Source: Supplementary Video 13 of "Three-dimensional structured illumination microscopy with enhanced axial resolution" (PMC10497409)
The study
The authors develop optical and deep learning methods for 3D SIM and try them on fixed and live cells. Here the low-light 3D SIM volumes were processed with two denoising networks and then a network intended to make resolution equal in all directions, so the frames show network output, not raw data.

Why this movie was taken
It is a live-cell use of the pipeline. A living Jurkat T cell expressing EMTB 3× GFP, a microtubule marker (grey), was placed on a coverslip coated with anti-CD3 antibody, which activates T cells and makes them spread. Single perspective view with x, y, z axes and a box outline. Red and green are filaments segmented by the authors, not extra dyes; yellow circles and arrows are added pointers. 100 volumes, one every 12.8 s; the printed clock runs from 0.0 to 1267.2 sec. Some frames are repeated. Scale bar 1 µm.

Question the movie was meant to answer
How do individual microtubule filaments, followed in 3D, behave over time in a T cell on an activating surface?

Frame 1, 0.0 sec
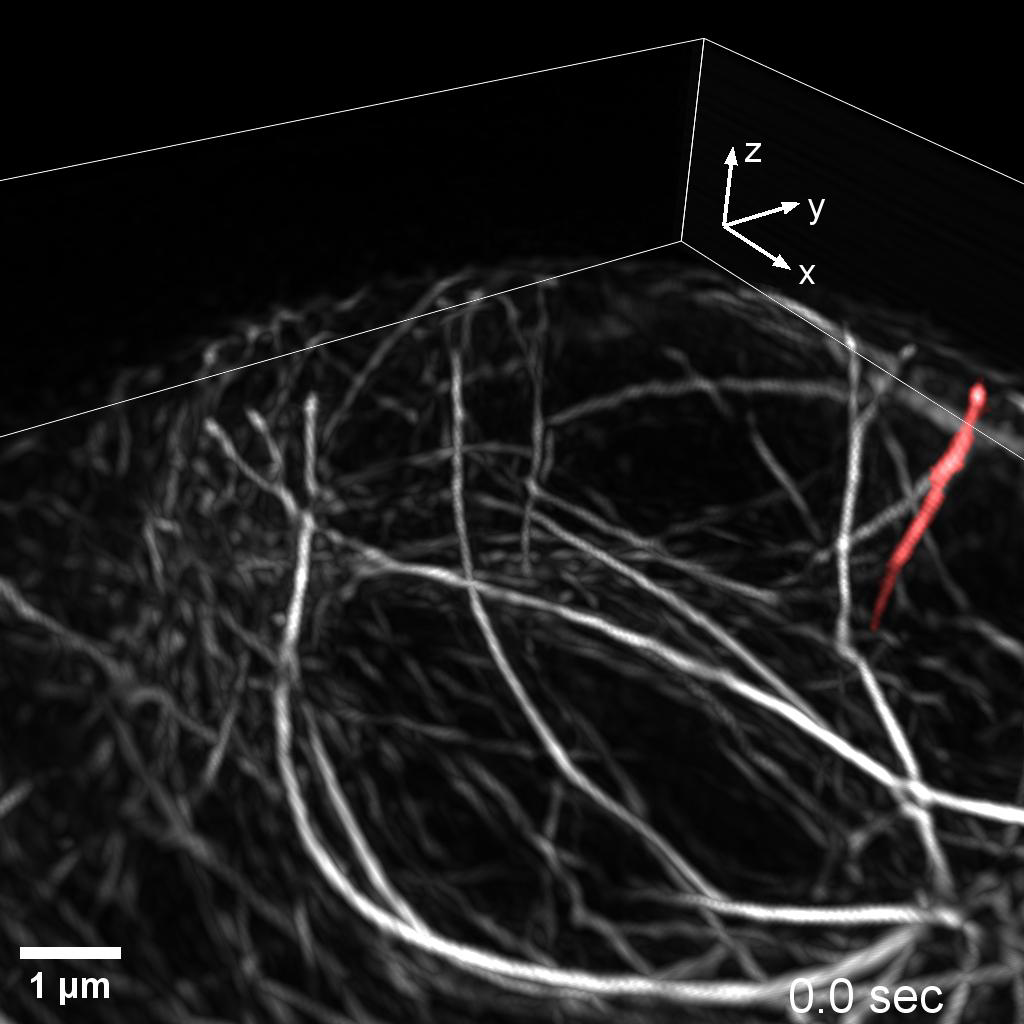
This is the microtubule array of a living Jurkat T cell, seen through the marker EMTB 3× GFP, which binds along the microtubule lattice, so a brighter strand probably holds several microtubules side by side. Microtubules are tubulin polymers whose plus ends typically grow, pause and shrink, while many minus ends are held at the centrosome. In T cells studied elsewhere, activating the T-cell receptor recruits dynein to the contact, where it pulls on microtubules and helps draw the centrosome in within minutes [PMC6608937], so that secretion is aimed at the target. Following single filaments in depth tests how they grow, shrink, bend and slide within that array.

At the start the cell already has a developed network. Thick, smoothly curved bundles several micrometres long arch through the volume and converge near the front right, but the centrosome is not there. In a companion view of this same cell (Supplementary Video 14) the authors place the microtubule-organizing centre in the dense meshwork of the left flank, beyond the branch point and about 3 µm above the lowest filaments, so the front-right convergence is probably a crossing of bundles. Finer filaments crowd the flanks and the upper margin, where many leave the imaged slab, only about 4 µm deep; an end there may be a cut rather than a tip. The large sparse spaces between bundles may be where the nucleus or other organelles exclude microtubules. The authors' segmented filament climbs obliquely to that upper face, so only its lower end could report growth. One frame cannot show whether it does, or how far activation has progressed.

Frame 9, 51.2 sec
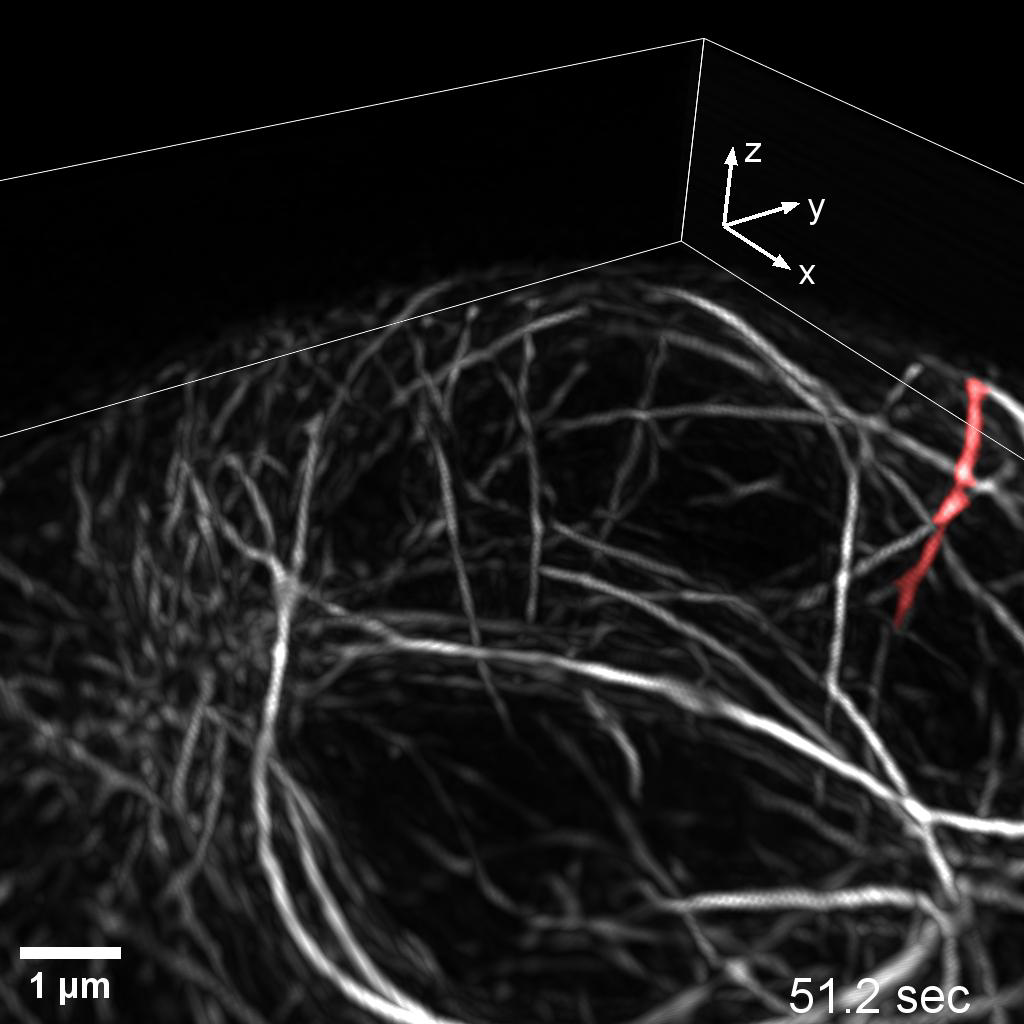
Over these 51 s the array deforms as a connected network and partly settles toward the coverslip, probably under pulling by motors and cortical flow. The branch point on the left flank shifts by roughly 0.7 µm, and the looping bundle below it sags out of view. In the authors' side-on view of the same cell the branch point lies about 0.4 µm lower by 51.2 s, so part of this shift is sinking rather than sideways sliding, and the organizing centre beyond it is lower too. Meanwhile the front-right crossing barely moves, so the settling is uneven.

Between the last two time points, the long strand through the sparse central region loses continuity. Its upper part now ends freely, a dim trace remains below, and a short bent piece lies nearby. Depolymerization, severing or unbundling could each produce this gap.

The segmented filament's upper limit stays nearly fixed, but it lies where the strand leaves the imaged slab, so it says nothing about a microtubule tip. Its lower end retracts by 12.8 s, then re-extends to about its starting length. This could be rapid shortening and regrowth, but that end is dim, and tracing error could give similar changes.

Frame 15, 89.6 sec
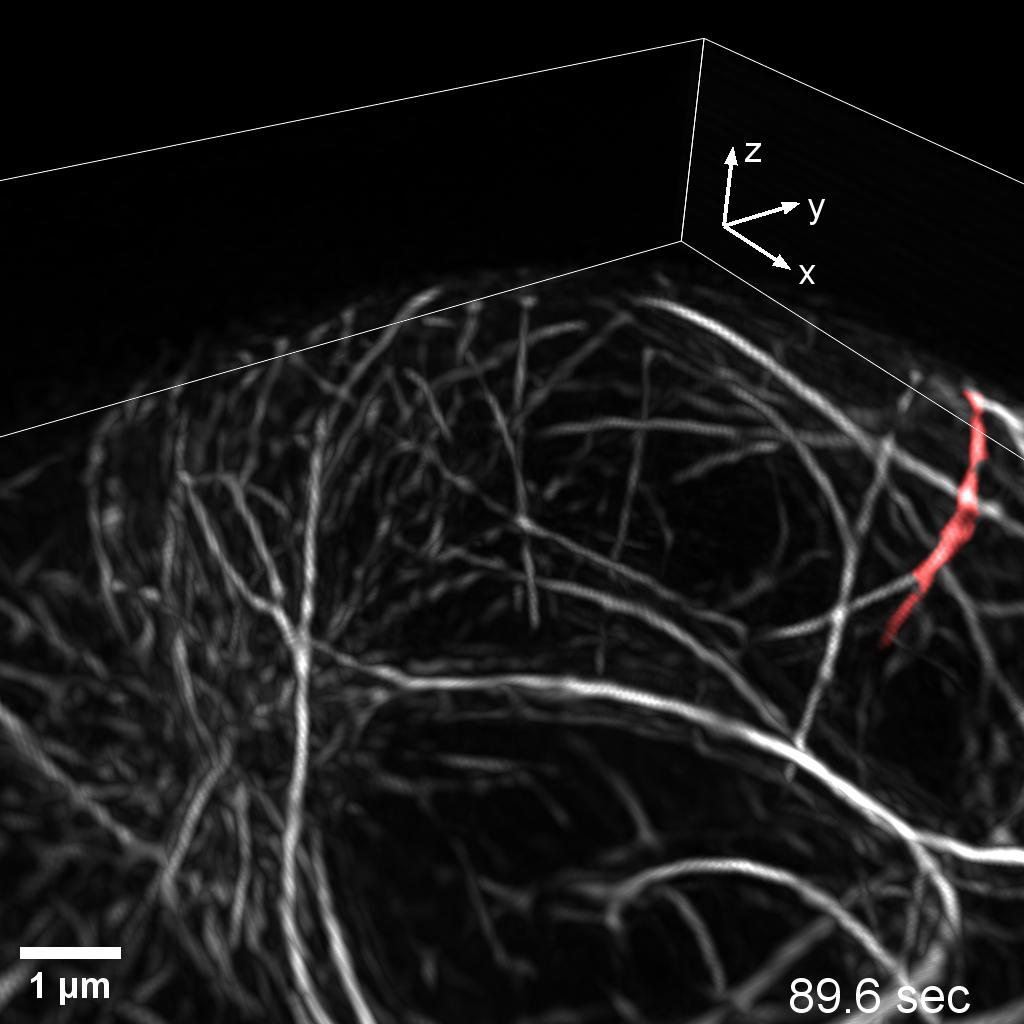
The microtubules zip together and buckle in this interval. The strand that descended to the front-right convergence runs onto the thick arching bundle within 12.8 s, moving their junction roughly 1.3 µm up the arch, where it then stays. Motor-driven crosslinking or sideways motion could do this, although overlap in depth could mimic part of it.

Below, a nearly straight bundle bows progressively into an arch, as expected if compression from its ends or a sideways push bends it. The bundle ends at the convergence also shift, by about a third of a micrometre. In the authors' companion view the organizing centre on the left flank now lies about 1.4 µm lower than at the start, so the whole array is being rearranged while the centrosome approaches the coverslip.

The segmented filament's lower end lengthens by about 0.8 µm between 64.0 and 76.8 s, then loses it by 89.6 s. Both changes imply about 4 µm/min. In a Jurkat study elsewhere, plus ends were modelled as growing near 18 and shrinking near 60 µm/min [PMC7817182], so these are slow net changes that could hide pauses or reversals between volumes. A dim strand already lay beyond the tip at 51.2 s, so the extension may be tracing; its absence now better supports real shortening.

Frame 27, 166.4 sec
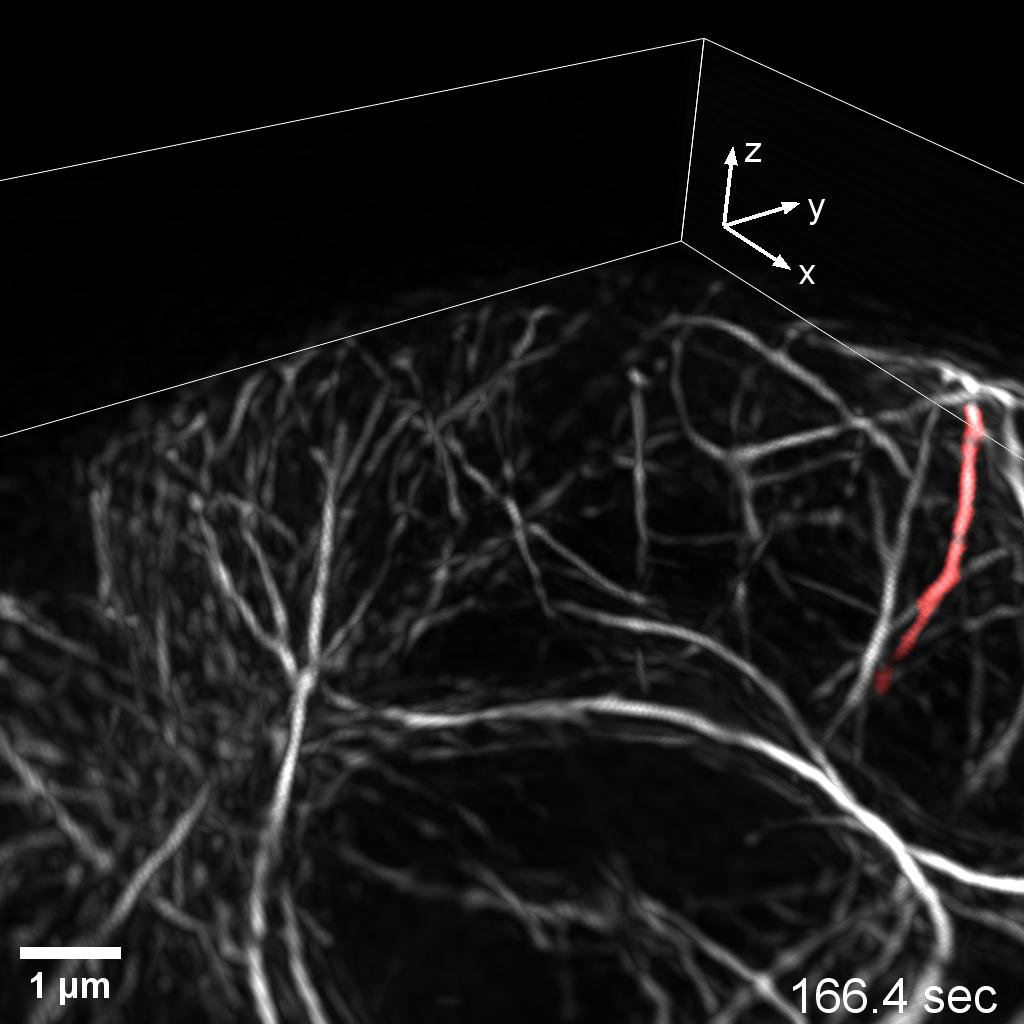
The array relaxes in some places while new connections form in others. The bundle that had buckled below the main arch flattens between 102 and 128 s, then fades from its old path by about 154 s. Released compression would explain the flattening; sinking out of view, unbundling or depolymerization could explain the loss. The main arch persists, so its crosslinked bundle is probably sturdier. The descending strand's junction with it dims and frays, so that attachment proves less lasting than it seemed at 89.6 s.

A thick bundle sweeps along the right flank by 115 s and is largely gone by 154 s, suggesting whole bundles swing sideways under motor or cortical forces.

The segmented filament's dim lower tip fluctuates by about half a micrometre, but near 128 to 141 s its trace meets a neighbouring strand, so growth is uncertain. At its upper limit the trace now stops short of the slab's upper face while a bright strand continues beyond, so the apparent loss there is tracing rather than a retracting end.

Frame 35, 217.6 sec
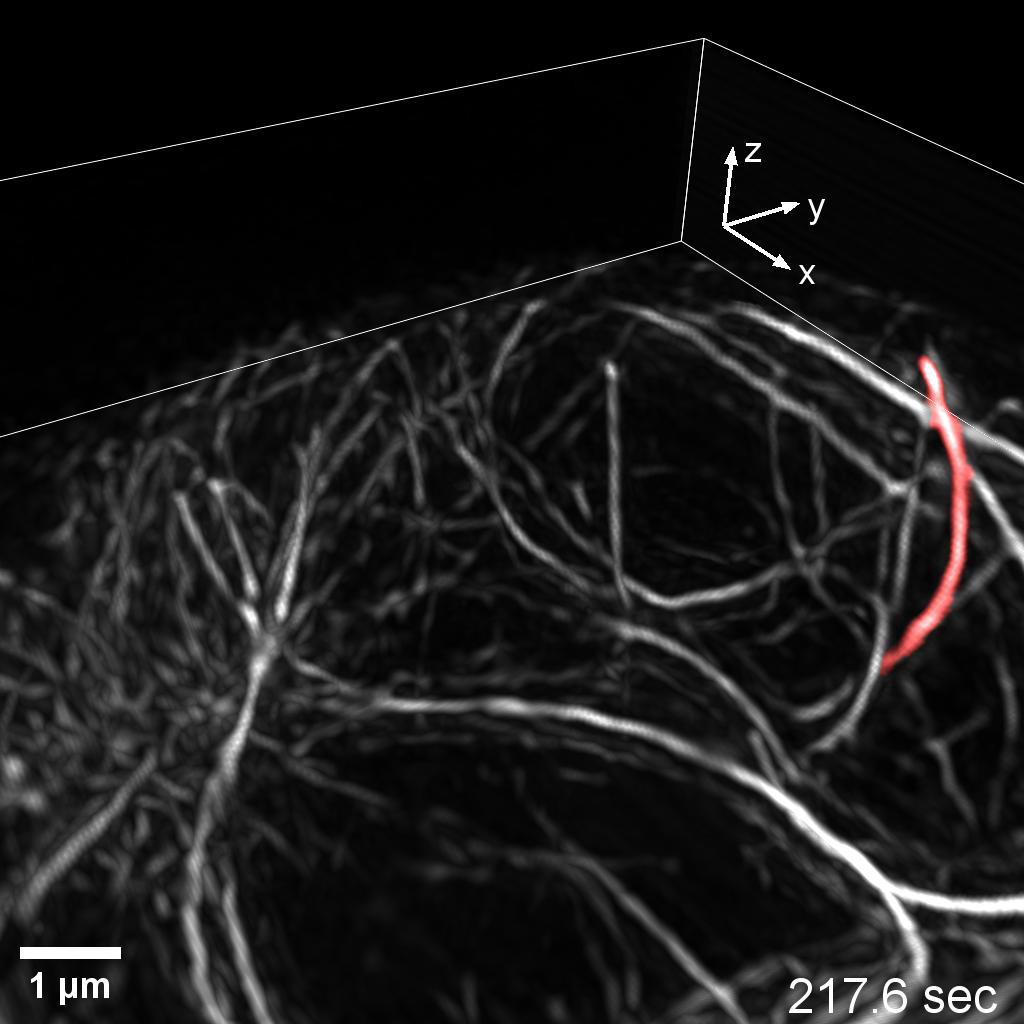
The array is being remodelled mainly by whole filaments bending and moving, rather than by obvious loss of polymer. In the sparse central region, a bundle that ran almost straight between its neighbours sags about 1.4 µm in projection, fastest after 192 s, and becomes a smooth curve meeting the foot of an upright strand. Compression or sideways pulling by motors, or cytoplasmic flow, could bow it this way. In the authors' companion view the organizing centre drifts about 0.6 µm away from the cell's middle and rises slightly, so its early descent is not steady.

Near the main arch, the descending strand also bows, and its lower end no longer clearly reaches the arch. The smaller bundle above the arch frays into separate tips where they merged. Loosened crosslinks would explain both, continuing the weakening seen earlier.

The segmented filament's kink smooths into an arc, suggesting elastic relaxation. Its lower tip crosses the neighbouring strand at 179 to 192 s, then withdraws roughly 0.4 µm. Between 192 and 204.8 s its upper trace jumps about 0.6 µm past a repositioned thick bundle, back toward the upper face of the slab, so newly traced length is likelier than growth.

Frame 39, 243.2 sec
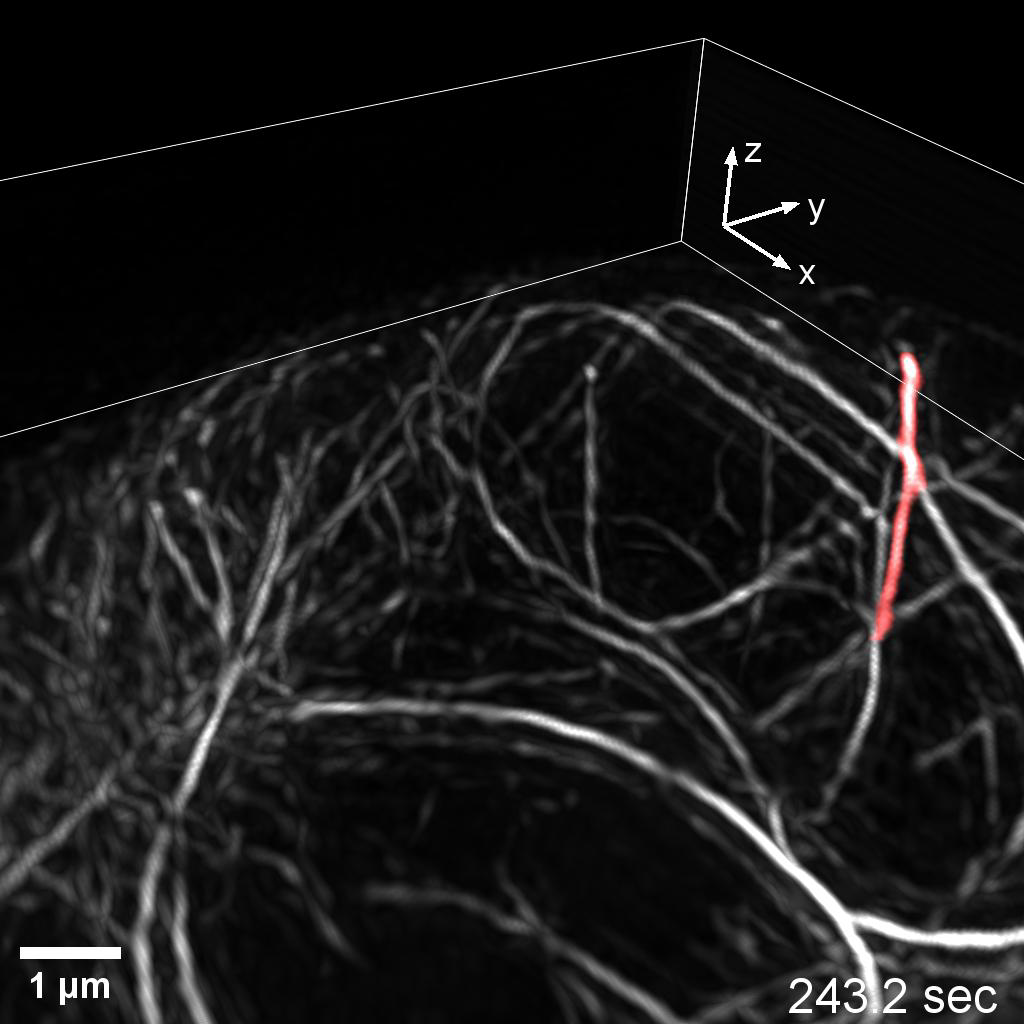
The array shifts largely as a linked whole: the left-flank branch point and the front-right fork both move roughly 0.3 to 0.5 µm the same way. Cell-wide movement could do this, though stage drift would look similar.

Local contacts also re-form. The smaller bundle's splayed tips above the main arch have drawn together into one strand that meets it, partly reversing the fraying seen at 217.6 sec. Crosslinkers or motors probably zip them, so this attachment seems reversible. The descending strand still fades just short of the arch.

The segmented filament's upper part straightens from an arc, mostly after 230 s, as a stiff polymer would when a bending load is released. Its traced lower tip lengthens about 0.9 µm by 230.4 s, then loses about 1.4 µm. The loss implies 6 to 7 µm/min, possible for depolymerization, but dim strands remain along the abandoned path and a curved one lay nearby beforehand, so switching of the trace between overlapping filaments is at least as likely.

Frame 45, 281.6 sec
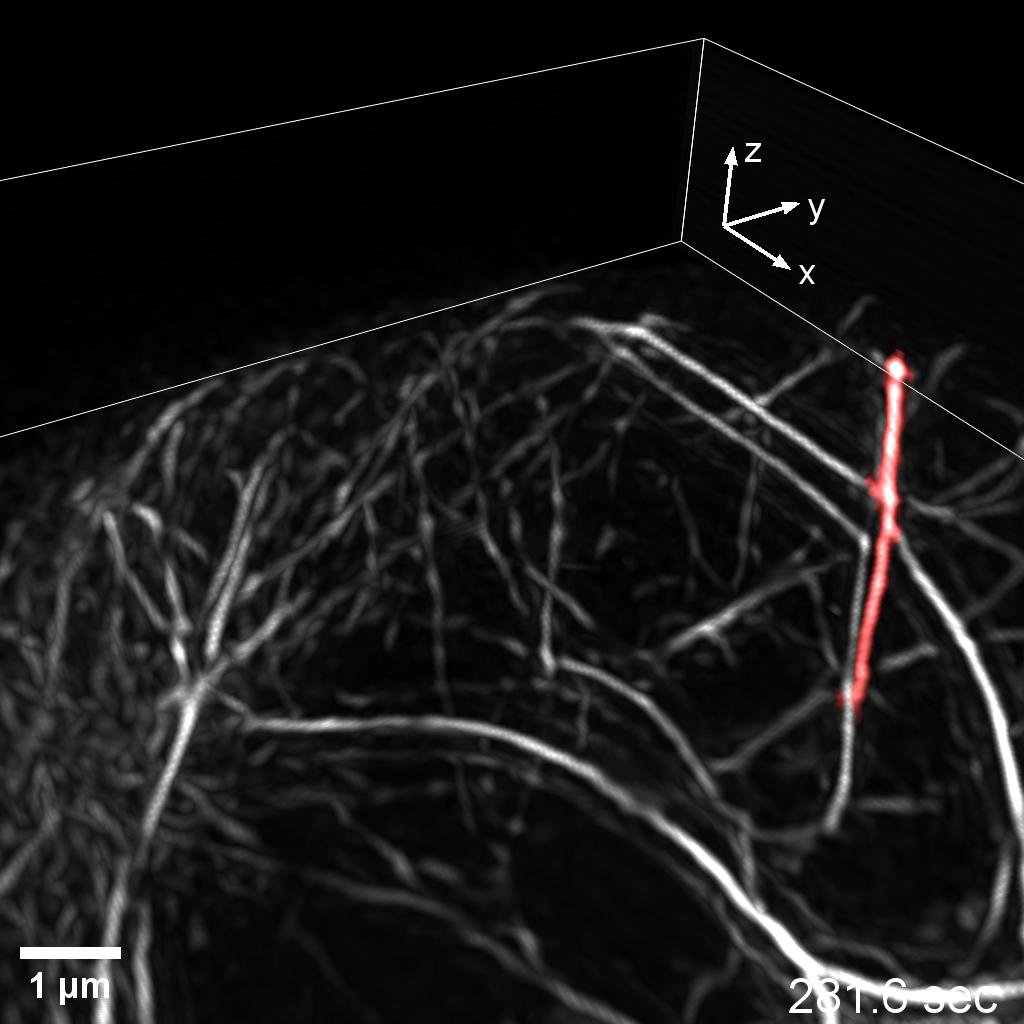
The network keeps shifting as a linked whole while one of its loops comes apart. The left-flank branch point and front-right fork again move about 0.5 to 0.6 µm in the same direction, so cell movement or steady stage drift remains likely.

Local rearrangements exceed that shift. The loop around the sparse central region dims from 256 s and has largely lost its outer arm by 281.6 s, leaving its right-hand part as an isolated, straighter piece. Unbundling, depolymerization or sinking out of view could do this. Meanwhile the two long upper bundles converge at their far ends by 268.8 s, perhaps zipped by crosslinkers or motors.

The descending strand straightens its lower hook, and a faint curved filament now links it to the smaller bundle above the arch, making an indirect connection.

The segmented filament lengthens to about 3.3 µm, shortens slightly, then reaches about 3.5 µm. Its lower tip now meets the descending strand, so growth along that neighbour and trace merging are both possible.

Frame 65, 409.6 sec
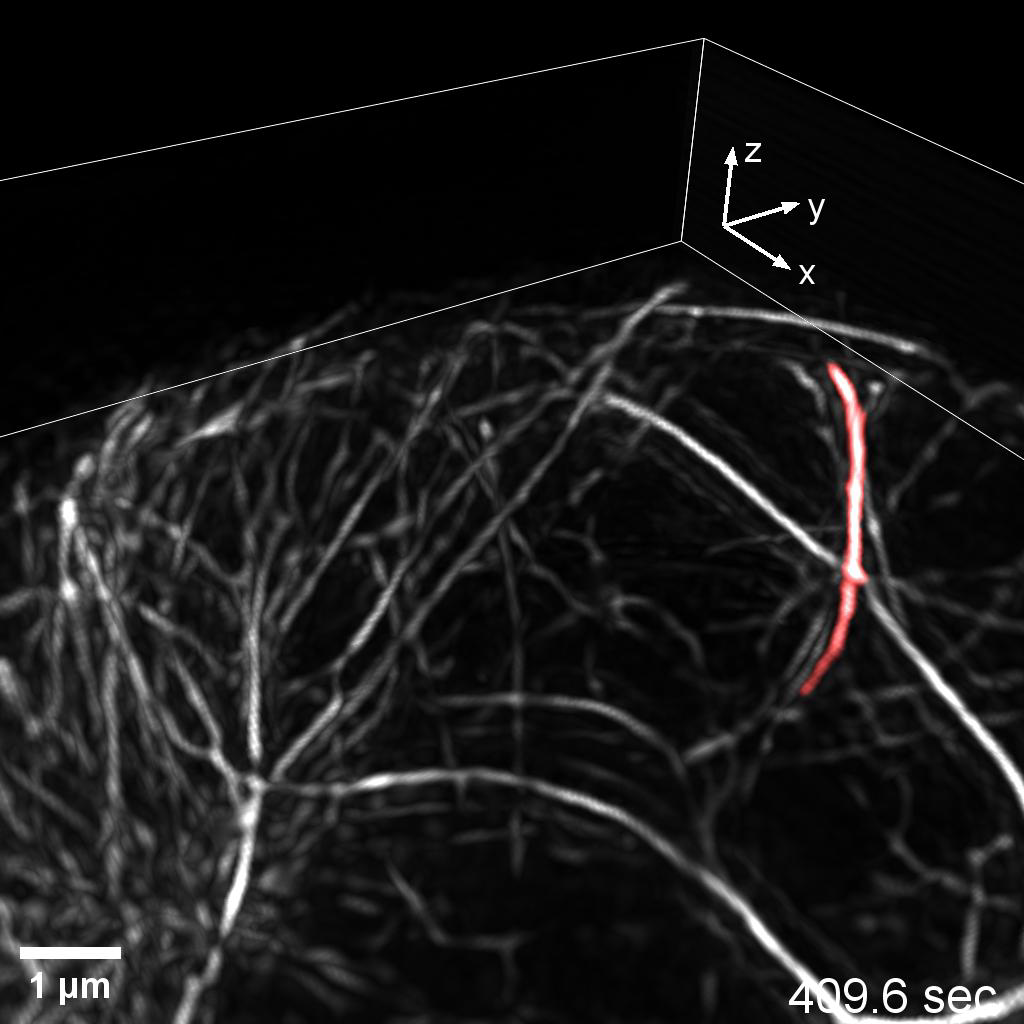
The network zips together in some places and loses polymer or visibility in others, while the left flank sinks toward the coverslip. The two parallel upper bundles close along their length, reading as one strand by 358 s, as crosslinkers or motors would cause, though loss of the dimmer bundle could contribute.

The segmented filament, running beside the descending strand at 320 s, joins its upper stretch by 345.6 s, then splays from it below at 358.4 s. That dim free branch, about 1 µm long, is gone by 384 s, and the descending strand's lower part fades by 409.6 s. Depolymerization of both ends fits, but sinking out of view remains possible, and the tip's apparent retraction partly reflects the trace moving onto the descending strand.

On the left flank, the branch point shifts about 1.1 µm while its strands fan out toward the upper margin. The authors' side-on views of the same cell show that most of this is descent: the branch point and the organizing centre near it each drop by about 1 µm, leaving the centre roughly 1.4 µm above the lowest filaments, whereas the crossing on the right drops only about 0.3 µm. Uniform drift cannot explain that, but dynein pulling the centrosome toward the contact, known from other T-cell work [PMC6608937], would.

